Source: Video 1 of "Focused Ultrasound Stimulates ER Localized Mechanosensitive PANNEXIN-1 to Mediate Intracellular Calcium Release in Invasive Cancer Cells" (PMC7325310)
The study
The authors apply focused ultrasound to cultured human cells, image intracellular calcium at the same time, and use channel blockers, knockdown and overexpression to ask how cells sense the stimulus.

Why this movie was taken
It is part of the basic description of the stimulus, in PC-3 cells, a highly invasive human prostate cancer line; a companion movie shows HEK 293T cells, used as the non-invasive line. No drug or transfection is mentioned for this movie. Cells are loaded with Fluo-4 AM, a dye that gets brighter when intracellular calcium rises (shown in grey). Single panel, widefield epifluorescence at 4× magnification, in buffer with normally 2 mM calcium. Frames are taken at 1 per second for 240 s. A 46-MHz transducer above the cells delivers low-intensity pulsed ultrasound from 50 s to 200 s; its beam is about 70 µm wide at the focus (about 6 cells). The focus position is not marked, and there is no printed clock or scale bar.

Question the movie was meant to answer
Does calcium in PC-3 cells change during or after focused ultrasound, and if so, when, in which cells, and with what pattern over time?

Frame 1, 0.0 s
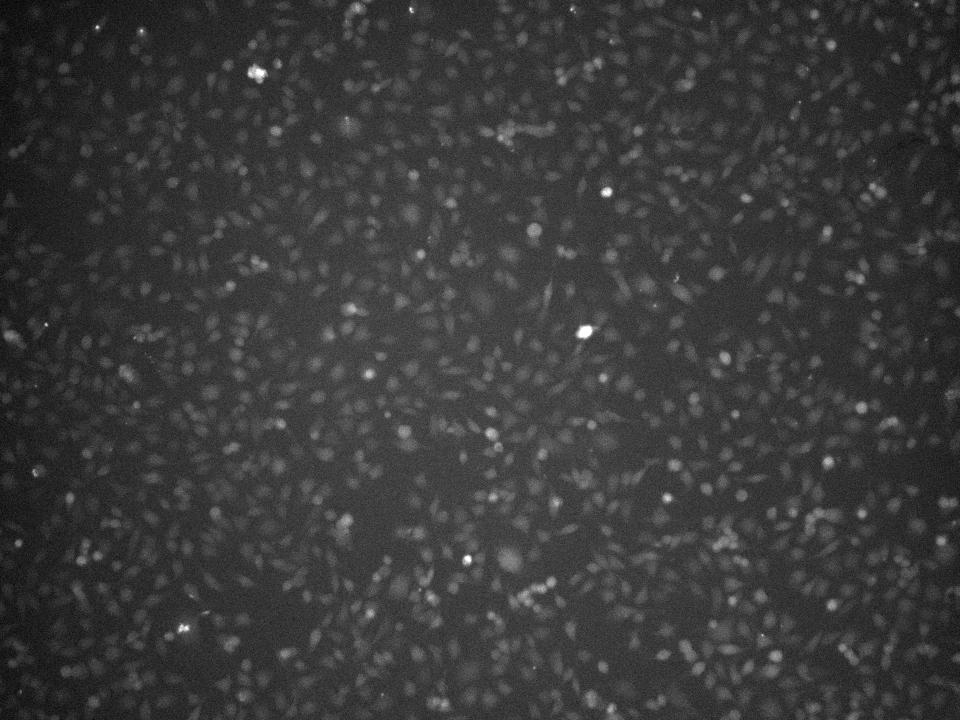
These PC-3 cells are resting before the stimulus, most of them holding cytosolic calcium low, as their uniformly dim Fluo-4 signal suggests. Human cells generally keep free calcium near 100 nM against about 2 mM outside, because pumps export it across the plasma membrane or load it into the ER. Opening a plasma-membrane channel or an ER release channel therefore raises calcium within seconds, and Fluo-4 brightens.

The cells, about 1,100 in the field, form a subconfluent sheet, some spindle-shaped or polygonal and spread, others rounded, with many close neighbours but also bare gaps. That layout matters: the beam covers only about six cells, so a response beyond the focus would need either a signal passed between cells, perhaps released ATP acting on purinergic receptors or gap junctions where cells touch, or a stimulus that itself reaches farther, such as ultrasound-driven flow.

A few cells are already very bright, including one near the centre of the field. One frame cannot tell a spontaneous calcium transient from a dying cell with sustained high calcium or heavy dye loading; rounded cells also look brighter in widefield because they are thicker. The next 50 s without ultrasound will show which of these fluctuate spontaneously, the baseline against which any evoked response must be judged.

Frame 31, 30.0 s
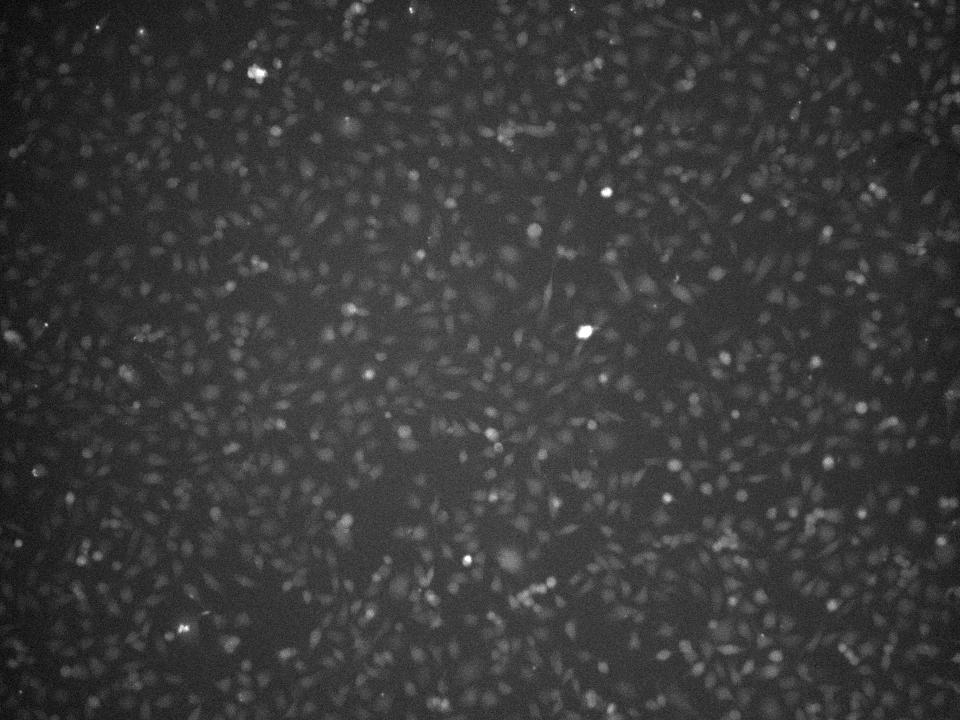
The PC-3 population stays at rest through this part of the unstimulated baseline. Most cells hold Fluo-4 as dim as at the start, and no group of neighbours brightens together or passes a wave along. Pump export and resting leak therefore appear close to balanced, and neither the buffer nor the illumination is setting off a widespread response. One solitary cell toward the right does brighten, climbing slowly from about 12 s until it stands clearly above its neighbours at 30 s, and another lower down rises slightly. Spontaneous calcium activity thus exists here but is very rare, about one clear case in some 1,100 cells, and it stays in the cell that starts it.

The very bright cells, including the one near the centre, stay bright throughout. That argues against a brief calcium transient caught by chance and favours sustained high calcium in damaged cells, or heavy dye loading in thick, rounded ones. The brightest look saturated, so they could hide fluctuations and are poor reporters of any response. With so quiet a background, coordinated brightening after 50 s would be hard to attribute to spontaneous firing.

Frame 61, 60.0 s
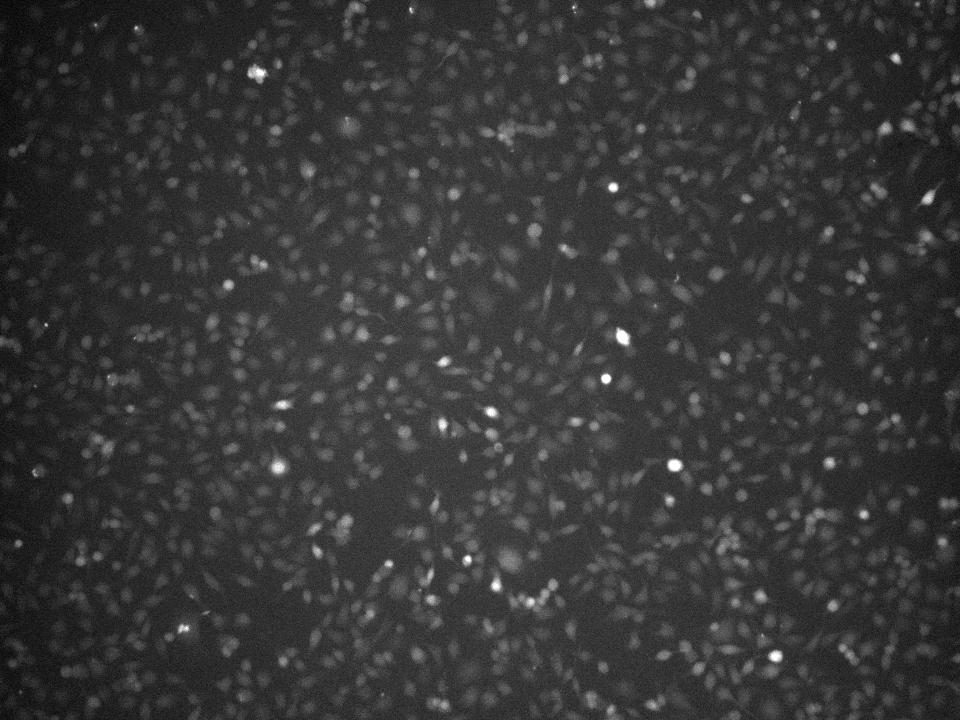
PC-3 cells have begun responding within 10 s of ultrasound onset. The lone spontaneous riser of the baseline has faded again by 50 s, Fluo-4 is near rest in almost all cells at 55 s apart from slight brightening in one cluster and a few single cells, and by 60 s a couple of dozen scattered cells shine strongly while about as many again have started to rise. After so quiet a baseline, this is probably evoked calcium entry, store release or both. A delay of several seconds fits a second messenger building up better than a channel that opens directly with the pulses.

The responders lie far apart, most of them from mid-field to the right edge but some well to the left, far beyond a six-cell beam, and many have dim neighbours. Diffusible ATP acting on unequally sensitive cells would fit, though no ordered front is resolved. A small field-wide dimming at 50–53 s also affects cell-free gaps, so it is optical and not a fall in calcium.

The bright cell near the centre and another above it start shifting at about 50 s, and a third bright cell leaves its place. The central one is carried about two cell spacings to the right by 60 s and stays saturated on the way. They are probably loosely attached cells pushed by ultrasound-driven fluid flow, and such flow could stress distant cells directly.

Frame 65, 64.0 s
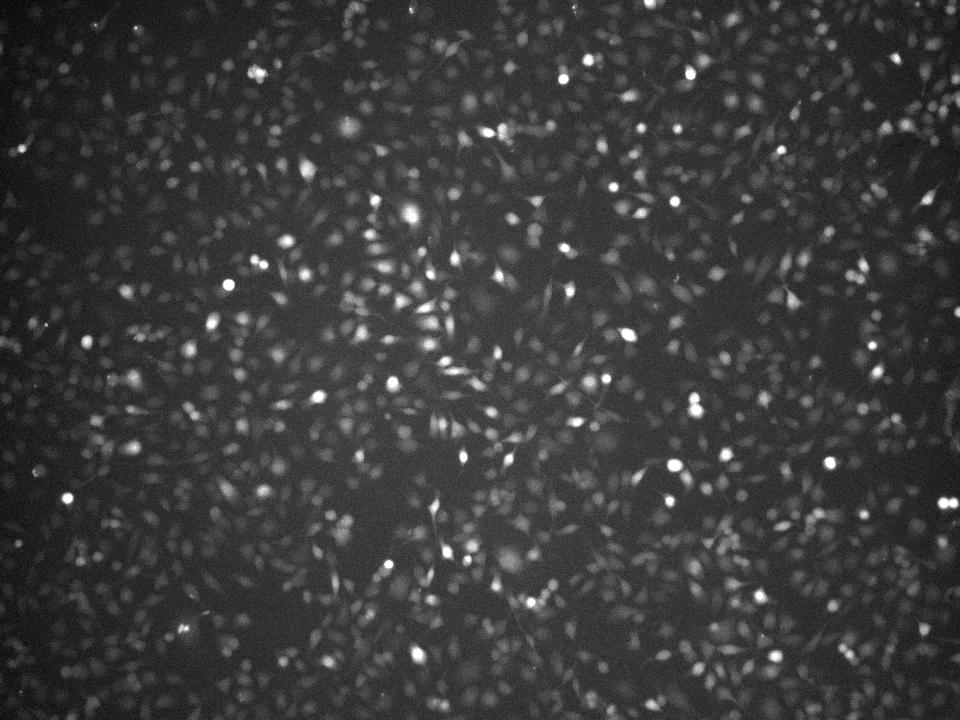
The PC-3 response is now recruiting many more cells, from a couple of dozen strongly bright at 60 s to about 150 at 64 s, with another hundred rising more weakly, scattered across the field. Most of the strong responders so far switch from dim to bright within 1–2 s. Just left of centre, close neighbours brighten as a group, with lower cells leading and those above following by 63–64 s. That local order fits a messenger such as ATP passing between cells. Across the sheet, the middle and the right tend to lead, while the lower-left corner is still almost silent. Yet distant cells near the left edge and upper right ignite in the same seconds, so no sharp front explains everything; flow or unequal sensitivity remains possible.

Several early responders, including cells below that group, have already dimmed by 64 s. Their calcium is therefore transient although ultrasound continues. Probably ER release or brief channel opening ends, while SERCA and plasma-membrane pumps clear the cytosol. Recovery also argues against widespread membrane rupture.

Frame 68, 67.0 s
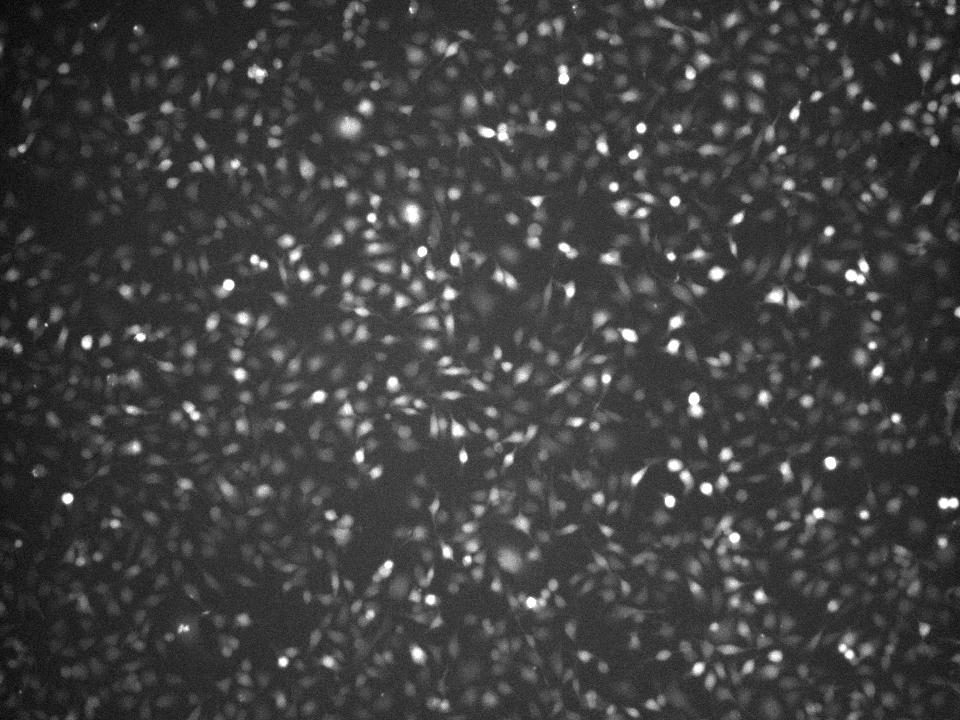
PC-3 recruitment continues at a high, steady pace: roughly 60–70 cells join each second, so the number above rest climbs from about 260 at 64 s to about 460, and responders reach across nearly the whole field. New Fluo-4-bright cells appear at the upper left, among spindle cells below the central group, to the right of centre and toward the lower right. Most strong responders climb within 1–3 s, fast enough for channel opening or for ER release that amplifies itself as calcium sensitises IP3 receptors.

Some newly bright cells border bare gaps, including two close together right of centre, without visible contact with earlier responders. Gap junctions alone therefore fit poorly; a diffusible messenger such as ATP, or direct flow stress, fits better. In earlier work on PC-3 cells at 38 MHz, the calcium wave crossed a scraped gap and occurred before gap junctions could form [PMC5545605]. Ignition in several regions within the same seconds still gives no sharp front, although cells near the middle tend to fire before those toward the lower left.

The group left of centre largely stays bright, while an elongated cell below it and several near the upper edge fade. Calcium clearance thus overlaps with recruitment, and cells differ in how long they respond as well as when they start, perhaps reflecting unequal receptor numbers, store content or pump capacity.

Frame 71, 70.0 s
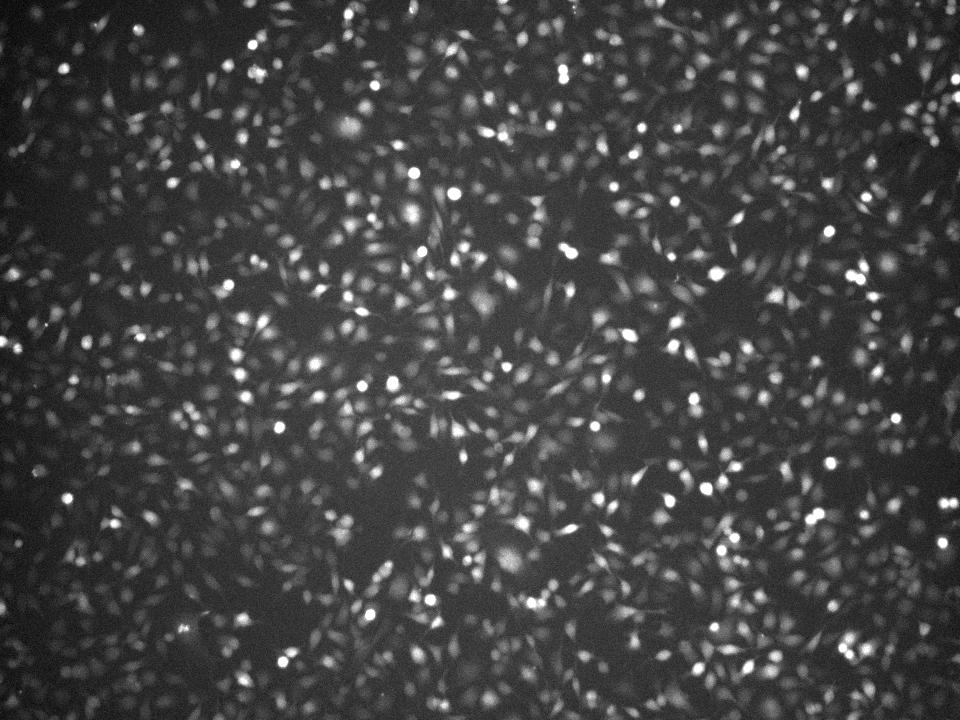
PC-3 cells are now turning over within the response: new cells join while earlier responders clear their calcium, so the population signal mixes staggered transients. Late responders include several rounded cells above and below the central group, which go from dim to very Fluo-4-bright over 1–2 s, many of them between 68 and 69 s. A broad, flat cell just right of that group brightens more gradually, over about 3 s. Thin, spread cells have a short light path in widefield, so its lower brightness need not mean less calcium.

Several cells that were bright at 67 s, including spindle cells near the upper middle and lower right of centre, are dimmer by 70 s, so fading is now widespread. Late cells light up beside fading ones, which fits different thresholds or delays, probably in IP3 build-up or channel activation, better than one front sweeping past. Much of the lower left stays comparatively dim, perhaps still below threshold, though illumination also falls off there.

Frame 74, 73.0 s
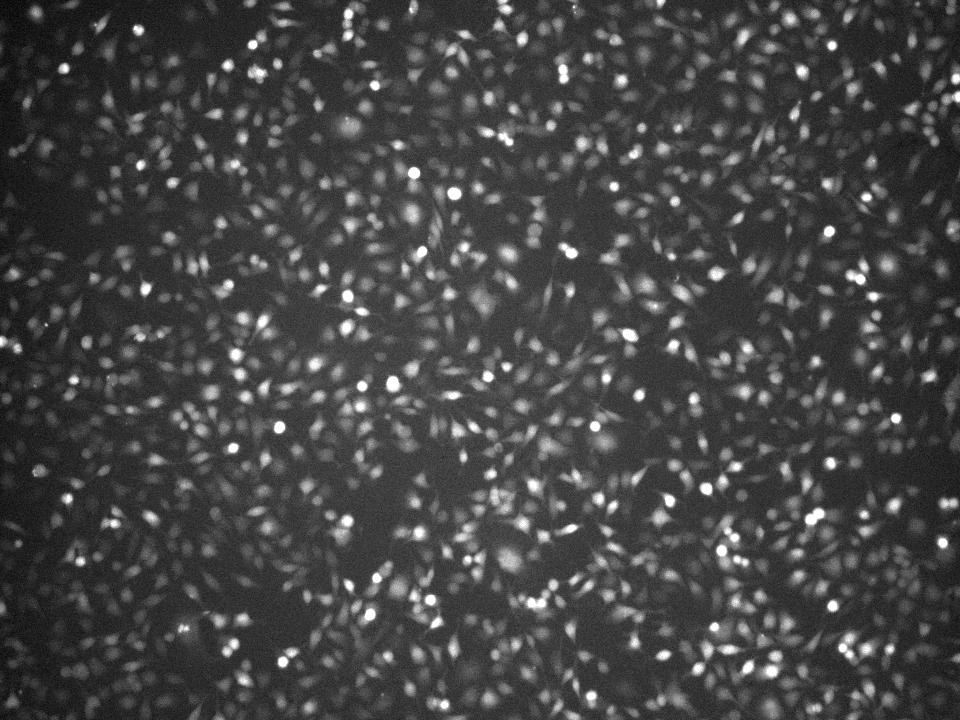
The PC-3 response is still growing, but more slowly: about 100 more cells rise above rest in these 3 s, yet average Fluo-4 gains only about a tenth, against about a third in the previous 3 s, because earlier responders are fading while ultrasound is still on. Much of the group left of centre, especially its upper cells, loses brightness, so even these longer responders are now clearing calcium. SERCA and plasma-membrane pumps probably outpace waning ER release or channel entry in them.

New cells still join at the upper right, left of centre, near the lower middle and now in the lower left, the region that lagged. In two adjacent rounded cells near the centre, one fades while its neighbour climbs and stays bright. That handover could be a messenger passing between them, or two cells with different delays; one pair cannot decide.

Two broad, flat cells, one right of the group and one farther down and right, brighten gradually over the whole interval. They are not exceptional: cells peaking now typically take about 3 s to rise, against 1–2 s for the first responders. Their slower rise may reflect a weaker stimulus or release that regenerates less sharply. The persistently saturated cells show no clear decline, consistent with my view that they are poor reporters.

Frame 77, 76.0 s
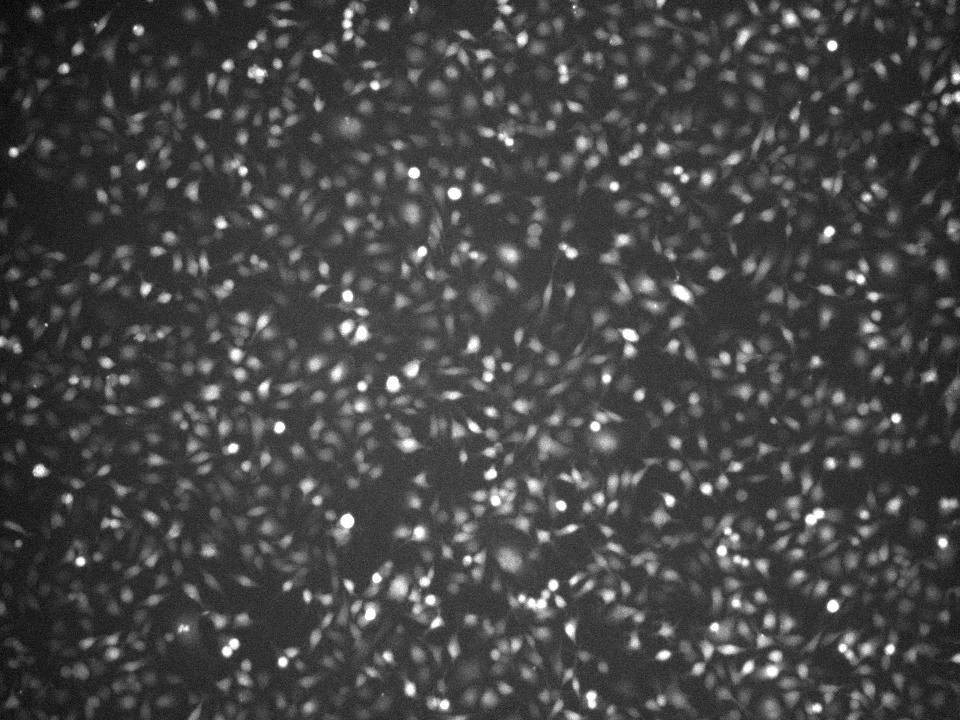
The PC-3 population reaches its peak at about 75 s, roughly 25 s into ultrasound: average Fluo-4 levels off because fading cells now balance new ones. About two thirds of the cells are above their resting level at once, the fullest involvement so far. Fluo-4 dims in many early responders, including two touching cells above and right of centre, which fade together over about 3 s, and others near the upper edge and right of centre, while weaker, slower responders are still climbing. With ultrasound still on, the fading probably reflects IP3-receptor inactivation, partly emptied ER stores or receptor desensitisation, while the pumps continue clearing.

Late recruits are fewer per second than before but far from rare. A spindle cell bordering the bare gap right of centre, a rounded cell at lower left of centre and one near the left edge become very bright within 1–3 s, so some cells can still mount strong transients after most have peaked.

Left of centre, a cell lights up by 74 s beside an already bright neighbour, and near the centre a rounded cell rises at 75–76 s just above a fading one. Such pairs allow local relay, but isolated recruits elsewhere show no consistent direction, so differing delays remain equally plausible.

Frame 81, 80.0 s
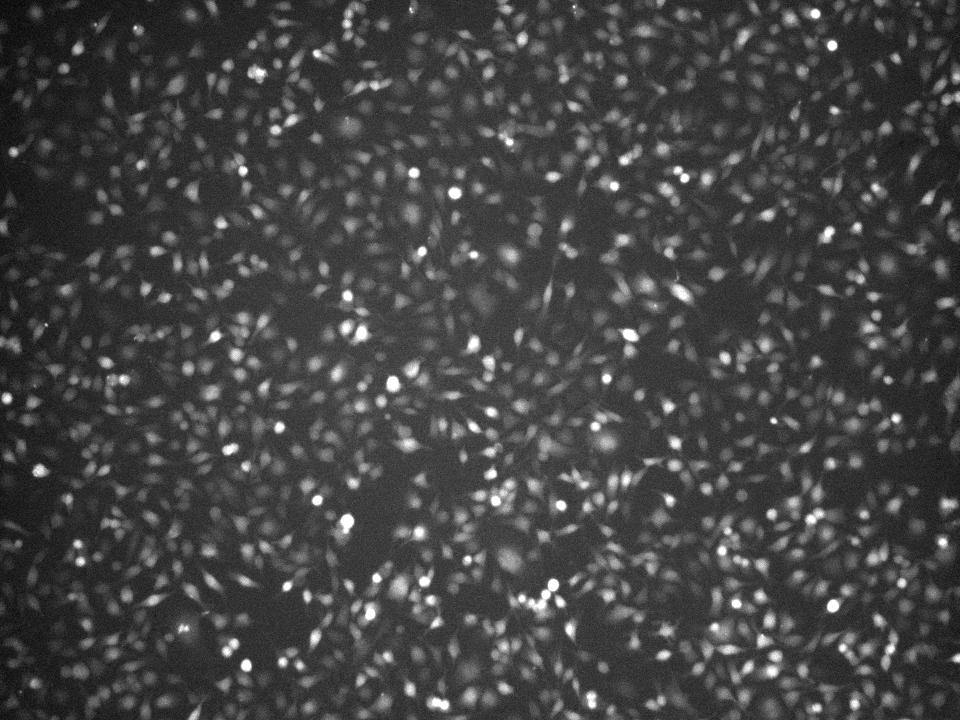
PC-3 cells now clear calcium faster than new cells join, and average Fluo-4 falls by about a tenth in 4 s although the pulses continue. It fades in scattered responders, including a small cell in the group left of centre and others near the upper edge, probably as release or entry wanes and pumps catch up.

Recruitment has slowed but not stopped: some 70 cells rise above rest for the first time in this interval, under 20 per second against 60 or more at the height. Some late recruits are sharp. A rounded cell beside the saturated cell near the central bare area climbs from moderate to very bright between 76 and 78 s, and spindle cells bordering the lower-left gap brighten, followed by a rounded cell near its lower edge. Most others now take several seconds. The dimmer lower-left region was therefore delayed, not unresponsive, as expected if the stimulus or its messenger reaches that corner last or weakest.

Near the centre, one of the very first cells to respond, bright at about 58 s and dim since, fires again and peaks at 79 s. Recovery of calcium therefore does not end its response: its stores or channels have reset within about 20 s, the first sign of repeated spiking.

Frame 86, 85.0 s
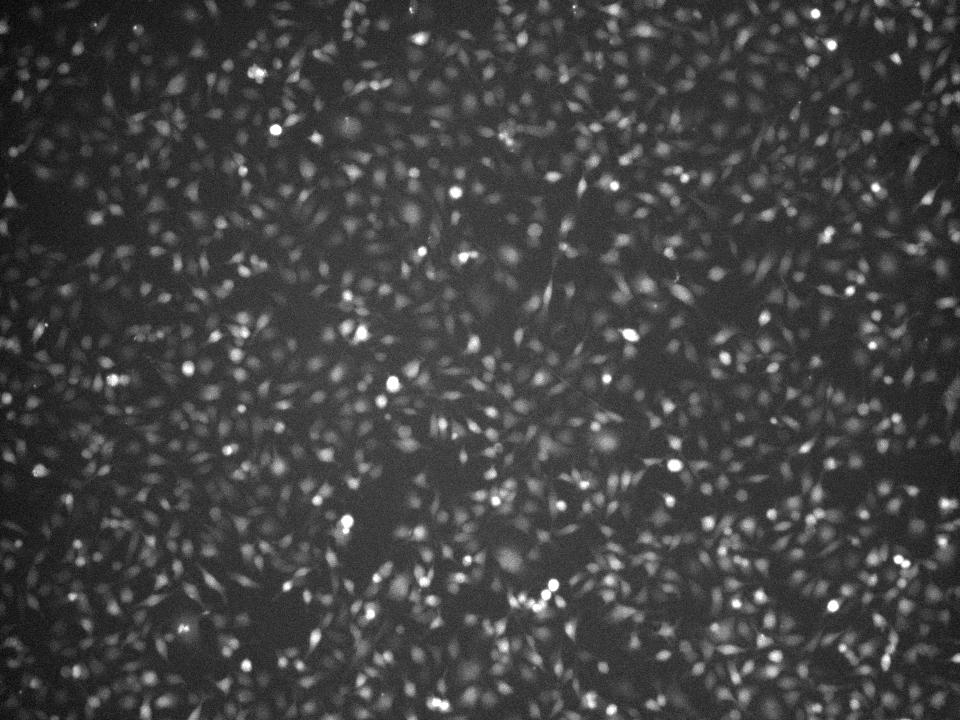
PC-3 cells continue to clear calcium under ongoing ultrasound, and average Fluo-4 has fallen by about a quarter from its peak. The spindle cell bordering the upper edge of the bare gap right of centre dims over about 3 s, and rounded cells above the centre, left of the central group and beside the lower-left gap fade too. Pumps therefore still work in these cells, which fits reversible signalling better than lasting membrane damage.

Cells that had not yet responded still join, about 14 per second and scattered. A rounded cell at upper left is very bright by 82 s, one at the lower right of the bare gap jumps between 82 and 83 s, and two neighbours at lower right light up near 85 s. First-response delays thus already differ by about 30 s between cells, plausibly reflecting slow IP3 build-up or unequal thresholds.

A small minority of the transients peaking now, fewer than one in ten, are second spikes in early responders, so cells still joining and cells already restarting begin to mix. A cell touching the saturated one left of centre brightens by 81 s, but that neighbour has been bright since about 64 s, so it is not evidence of a quick relay.

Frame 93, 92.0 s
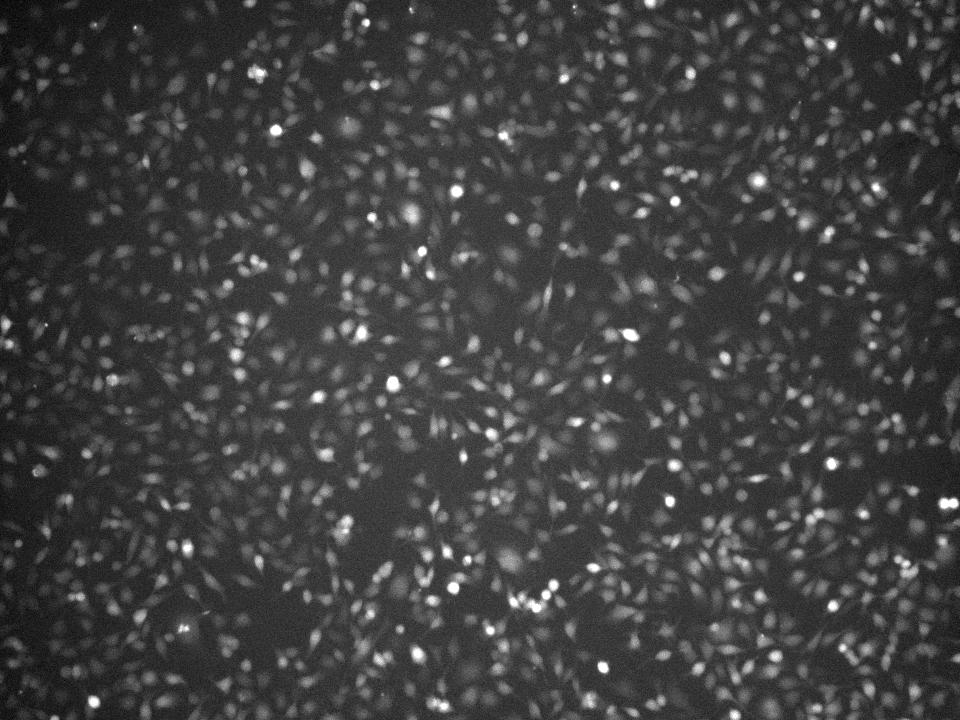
PC-3 cells are beginning to fire second calcium spikes, and these now rival first responses: of the strong Fluo-4 rises in this interval, about half occur in cells that already fired around 64–70 s and recovered. A cell left of centre that peaked at 66 s is rising again by 92 s, one at upper left of centre repeats its 68 s spike, and one near the lower edge that fired at 64 s peaks again at about 91 s. Others, such as the rounded cell between the lower bare gaps, rise for the first time, some 40 s into ultrasound. Average Fluo-4 stops falling near two thirds of its peak as restarting cells offset fading ones.

A repeat after about 25–30 s fits cyclic ER release: calcium opens and then inhibits IP3 receptors, SERCA refills the store, and the cell can fire again while its stimulus lasts. Repeated entry through plasma-membrane channels is also possible. The repeats come at different moments in different cells, so they show no common front.

The very bright cell on the gap's left margin fades from about 87 s, as does one left of the central group. Extreme brightness can therefore be reversible, and does not by itself mark damage.

